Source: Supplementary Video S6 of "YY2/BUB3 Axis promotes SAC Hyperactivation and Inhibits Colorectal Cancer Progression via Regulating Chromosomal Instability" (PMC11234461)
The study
The authors change the levels of the transcription factor YY2 and of BUB3, a component of the spindle assembly checkpoint, in the near-diploid human colorectal cancer line HCT116, and examine cell division, chromosomal instability and survival.

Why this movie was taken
It shows live HCT116 cells transfected with a BUB3 overexpression vector, to be compared with control cells in other recordings. The methods say nuclei were stained with Hoechst 33342 (DNA) 30 min before imaging on an inverted fluorescence microscope; the frames are shown in green, which the paper does not explain. Single panel. The methods state one image every 5 min; the printed clock runs from 00:00 to 02:00, presumably hours:minutes, and about 13 distinct frames suggest roughly 10 min steps here. Playback is one frame per 200 ms. No scale bar is visible in the first and last frames.

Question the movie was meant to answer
What happens to the stained nuclei of BUB3-overexpressing cells during the recording, and when?

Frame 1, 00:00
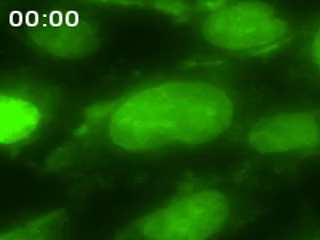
These HCT116 cells carry an added BUB3 vector, and BUB3 belongs to the spindle assembly checkpoint. In dividing cells, BUB3 binds phosphorylated KNL1 at kinetochores that lack proper microtubule attachment and brings in BUB1 and BUBR1. The resulting mitotic checkpoint complex, which includes MAD2 and CDC20, restrains APC/C, so securin and cyclin B persist and sister chromatids stay together until every chromosome is attached. Excess BUB3 might prolong this arrest or unbalance the checkpoint, leading to delayed division, missegregation or death; the movie asks which outcome the DNA shows.

At the start, the central cell appears to be in interphase: its stained chromatin fills a large, smooth-edged oval nucleus, with slightly brighter patches but no separate condensed chromosomes or metaphase plate. The shallow indentation on one side probably reflects a bent or lobed nucleus, though two overlapping nuclei cannot be excluded. It is larger than its neighbours, which could fit G2 or extra DNA, but size alone cannot settle that. Most neighbours also look like interphase cells. One cell at the edge has a far brighter nucleus, possibly compacted or dying chromatin, or simply heavier dye uptake; saturation hides its texture. Faint signal outside the nuclei means the label is not strictly confined to nuclear DNA. The checkpoint is therefore not yet visibly engaged.

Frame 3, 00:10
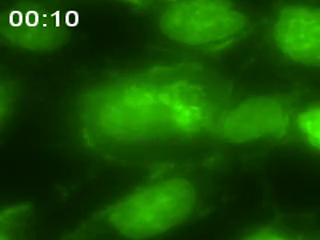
The central HCT116 cell has probably entered mitosis, since its chromatin is reorganising while its neighbours keep smooth interphase nuclei. Its crisp oval nuclear outline is gone. Bright, irregular clumps and short strands of stained DNA now lie toward one end and along one edge of the former nucleus, with diffuse signal beside them. This fits condensin and CDK1-driven chromosome compaction with nuclear envelope breakdown, i.e. prometaphase, although the envelope itself is unlabelled. The haze may be chromatin lifted out of focus as the cell rounds up.

Ten minutes is an ordinary time for this change: in the study's control recording a smooth nucleus gives way to condensed chromosomes within one 5-minute step. The cell was therefore probably in late G2 or early prophase at the start, as its large nucleus allowed, and excess BUB3 has not visibly slowed entry. No metaphase plate is visible, so many kinetochores are presumably unattached and would be recruiting BUB3, but nothing here reports checkpoint activity. Early apoptotic condensation remains possible. The very bright neighbour left view because the field shifted, so its fate is unknown.

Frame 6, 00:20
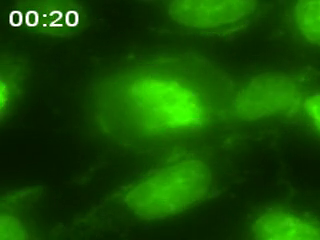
The central HCT116 cell is gathering its condensed chromosomes into one mass, as expected when prometaphase chromosomes congress toward the spindle equator. The separate clumps and strands have merged into a single, brighter, oblique block of stained DNA, sharp along one side and hazy along the other. Kinetochore microtubules, dynein and CENP-E motors and chromosome-arm forces probably drive this, though no spindle is labelled.

The block is still broad, so it may be a tilted metaphase plate or an incompletely aligned group. Kinetochores that remain unattached would keep the BUB3-dependent checkpoint active. No sister separation is visible, but at most about 20 minutes after the last interphase view that is normal timing and does not yet indicate a delay.

A wide, faint cytoplasm still surrounds the DNA, with no fragmentation, which makes the apoptotic alternative raised earlier less likely, though not excluded. Neighbouring nuclei stay in interphase, so the change belongs to this cell.

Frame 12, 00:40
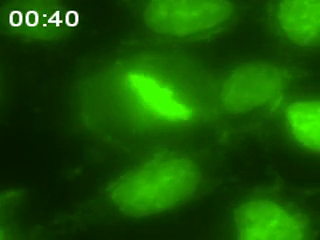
The central HCT116 cell has completed most of its chromosome congression and now holds a metaphase plate. The broad block of DNA narrows within the first 10 minutes, keeping a hazy flare at one end, and by 00:40 that flare has been drawn in, leaving a compact bar seen nearly edge-on with cytoplasm on both sides. Sister kinetochores are probably becoming bi-oriented on opposing microtubules, with Aurora B helping to release faulty attachments. This orderly alignment makes early apoptosis unlikely and supports the prometaphase reading.

The bar's slightly ragged edge probably reflects chromosome arms, and no clearly separate chromosome is visible, although saturation or focus could hide one. As attachments mature, BUB3 and its partners should leave kinetochores and the checkpoint should weaken, but alignment alone does not show that it is satisfied. The sisters have not separated about 30–40 minutes after probable mitotic entry, which is still compatible with ordinary timing in cultured human cells, so BUB3 excess has not yet produced an evident arrest.

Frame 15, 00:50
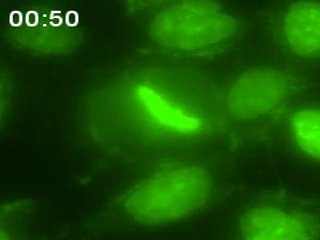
The central HCT116 cell stays in metaphase and tightens its plate: the chromosomes still form one unsplit bar, now slimmer and smoother along its edges, with both ends drawn into a shallow curve toward one side of the cell. The last chromosomes are probably settling at the equator as opposing kinetochore microtubules balance and polar ejection forces push the arms inward. The bend may reflect uneven spindle forces or a slight tilt of the plate. An early anaphase seen before the sister sets can be resolved is conceivable, but no gap or second bar supports it.

Cohesin therefore appears still intact, implying that APC/C has not yet triggered enough securin destruction to free separase. A few unsatisfied kinetochores could be holding the checkpoint on, or it may already be off, with cyclin B and securin still being degraded. At roughly 40–50 minutes after probable mitotic entry, this is not clearly a BUB3-induced delay.

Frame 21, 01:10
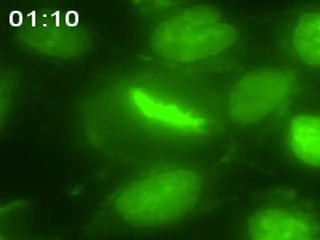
The central HCT116 cell is still in metaphase, and its wait before anaphase is now longer than in the control recordings. The chromosomes remain in one unsplit plate at 01:00 and 01:10, so cohesin is evidently still holding most sisters together and APC/C has not yet freed enough separase. The plate turns by about 5–6 degrees in each step and is slightly longer from 01:00, probably from spindle rocking driven by cortical dynein on astral microtubules, although a change in tilt would look similar. By 01:10 one face and one end are more ragged, which probably reflects chromosome arms or small oscillations; the first loosening of sisters is possible, but no second set is visible.

An hour or more has passed since probable mitotic entry, with at least 30 minutes in a formed plate. The study's control cell separated its sisters 35–45 minutes after entry. Excess BUB3 could be sustaining the checkpoint, and BUB3 overexpression delayed mitotic exit after nocodazole release in other HCT116 work (PMC6946706). Unseen attachment errors or phototoxicity, which prolongs mitosis in strongly lit human cells (PMC10620154), could also delay anaphase, and one cell per condition cannot separate these. The chromatin shows no fragmentation.

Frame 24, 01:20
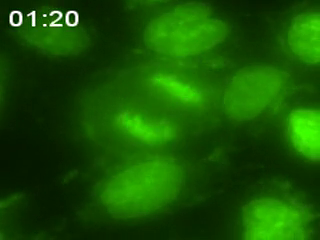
The central HCT116 cell has entered anaphase. Its single metaphase plate has split into two roughly parallel sets of chromosomes, already about one nuclear width apart. Separase has presumably cleaved cohesin after APC/C-CDC20 destroyed securin, so the checkpoint must have been satisfied or overridden. Shortening kinetochore fibres (anaphase A) and the elongating spindle (anaphase B) then probably pulled and pushed the sisters apart, all within one 10-minute step.

The lower set bends back at its ends toward its sister, probably because long chromosome arms trail behind their centromeres. It is also hazier, likely from a tilt out of focus. The sets are similar in size and their summed stain agrees within about 5%, which argues against a grossly unequal split. No obvious bridge or lagging chromosome lies between them, though thin or out-of-focus DNA could be missed and an error of one chromosome would not show.

Mitotic entry to anaphase therefore took roughly 60–80 minutes, against 35–45 minutes in the study's control cell. Most of the extra time was spent with chromosomes already aligned, as expected if a prolonged checkpoint holds back APC/C, but excess BUB3 did not impose a lasting arrest here. No cleavage furrow is evident yet.

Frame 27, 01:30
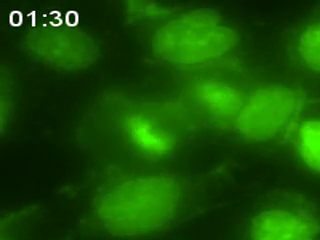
The central HCT116 cell has moved into late anaphase or early telophase. Its two chromosome sets now lie about 1.6 times as far apart, and the axis between them has swung so that the upper set has come up against a neighbouring nucleus. Antiparallel microtubule sliding in the midzone, with cortical dynein pulling on astral microtubules, probably drives this anaphase B elongation. Cell reshaping may add to it.

The lower set has drawn in its trailing ends into a short, dense bar, consistent with arms catching up and anaphase compaction. The upper set is broader, dimmer and blurred, more likely from tilt or defocus than earlier decondensation, so its DNA content cannot be compared with its sister's.

Cytoplasmic signal seems narrower between the sets, with darker indentations on either side, suggesting RhoA-driven furrow ingression, though no membrane is labelled. No bright bridge or lagging chromosome is visible. BUB3 excess has not stopped mitotic exit here.

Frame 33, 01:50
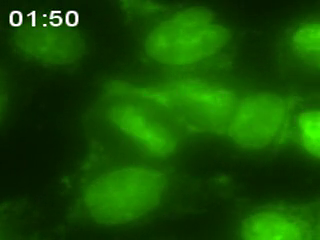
The central HCT116 cell has moved through telophase, and its two daughters are rebuilding interphase-like nuclei. Most of the change comes by 01:40: the short, bright bar in the lower daughter becomes a longer, wider and dimmer oval, and the upper set also spreads. By 01:50 both are only slightly larger and smoother. With CDK1 activity gone, phosphatases probably allow condensin to release and the nuclear envelope and pores to re-form; nuclear import would then swell the nuclei.

The sets no longer move apart and sit slightly closer, so anaphase B has ended and the daughters are probably flattening and respreading. A bright streak appears beside the lower nucleus, toward its sister. It resembles the extranuclear signal around neighbouring cells, so cytoplasmic label is likelier than a chromatin bridge, but a bridge cannot be excluded. Final abscission cannot be judged without a membrane label. No fragmentation or obvious micronucleus is visible: BUB3 excess has allowed this cell to produce two nuclei, although their chromosome numbers remain unknown.

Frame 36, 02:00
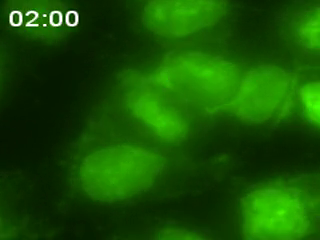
The two HCT116 daughters continue leaving mitosis, with their chromatin spreading into nuclei that have probably resealed and are importing protein. The lower nucleus becomes slightly shorter, wider and smoother but stays denser than interphase neighbours, so decondensation is incomplete. The upper one now has a fuller, rounded outline with a bright patch inside, although overlap and focus blur its edge. The daughters again sit slightly closer, consistent with respreading after anaphase B.

The streak between them is now a compact patch at the near end of the upper nucleus. It does not span the pair, which weakens the bridge idea; cytoplasmic label is likely, but a nuclear lobe or micronucleus remains possible. A thin wavy thread between the upper daughter and its neighbour is probably a cell edge or protrusion, since it does not join the sisters.

This BUB3-transfected cell therefore divided within the recording, with anaphase first seen at 01:20. One cell cannot establish a BUB3 effect, correct chromosome numbers or later survival.

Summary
The spindle assembly checkpoint couples chromosome attachment to sister separation. Unattached kinetochores recruit BUB3 with BUB1 and BUBR1, restraining APC/C-CDC20 until attachments mature, after which separase can cut cohesin. None of these proteins is labelled here, so their activity is inferred from the DNA. The central HCT116 cell begins with a large interphase nucleus (00:00) and has probably entered mitosis by 00:10, when its chromatin forms clumps and strands. Its chromosomes gather into one broad mass (00:20) and align as a compact metaphase plate by 00:40. The sisters stay together through 01:10 and are separated by 01:20. By 01:30 the two sets lie farther apart, probably through spindle elongation, with signs of furrowing. Their chromatin spreads from 01:40, and two nuclei are re-forming at 02:00. Entry to anaphase took roughly 60–80 minutes, assuming the clock reads hours:minutes, against 35–45 minutes in the study's control cell. Most of the extra time falls in metaphase: a delay, but not a lasting arrest.

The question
In the one cell that can be followed, the stained nucleus condenses, aligns, divides and starts rebuilding as two daughters. Entry falls between 00:00 and 00:10, a formed plate is clear at 00:40, anaphase begins between 01:10 and 01:20, and nuclei re-form from 01:40 to 02:00. The movie answers this sequence clearly; the frames at 00:20, 01:10, 01:20, 01:30 and 02:00 show it best. The effect of BUB3 is only partly answered. The control cell (S1) splits its sisters by 00:45, and a wild-type cell (S3), already condensed at its first frame (00:05), by 00:50, so this cell is slower than both. The delay fits a stronger checkpoint, and BUB3 overexpression delayed mitotic exit after nocodazole release in other HCT116 work (PMC6946706). However, each recording follows one dividing cell, the BUB3 level is not reported, sampling is every 10 minutes, and light damage can also prolong mitosis (PMC10620154). A cell that also overexpresses BUB3 but lacks YY2 (S7) divides by 00:50, so BUB3 alone need not give this timing. After anaphase, chromatin spreads within about 20 minutes here and in the control, so mitotic exit looks ordinary. No chromosome fragmentation or obvious lagging chromosome appears, but small errors, abscission and later survival remain unresolved.

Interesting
1. The mother nucleus is indented, covers roughly twice the area of several neighbours and carries roughly two to three times their summed stain. That fits a G2 nucleus but also one with extra DNA; confidence in extra DNA is low, because out-of-focus light and display scaling distort the sum. Calibrated DNA intensity or chromosome counts, with a lamin label to show lobes, would test this.

2. The daughters re-form unequally: at 02:00 the lower chromatin is narrow and dense, while the upper is broader, with an extranuclear-looking bright patch at its near end. At 01:20 the two chromosome sets had nearly equal stain, and the control cell's daughters also differ in shape, so tilt, overlap or cytoplasmic label is the likelier explanation. A micronucleus or a small difference in chromosome number is possible, with low confidence. Confocal stacks with H2B, lamin and centromere probes would decide.

3. The division axis swings by about 20 degrees between 01:20 and 01:30, bringing one daughter against a neighbour. I am fairly sure of the movement, not its cause: cortical dynein pulling, cell reshaping or crowding could contribute. Labelled tubulin and membrane, with sparse plating or dynein inhibition after anaphase onset, would help separate them.

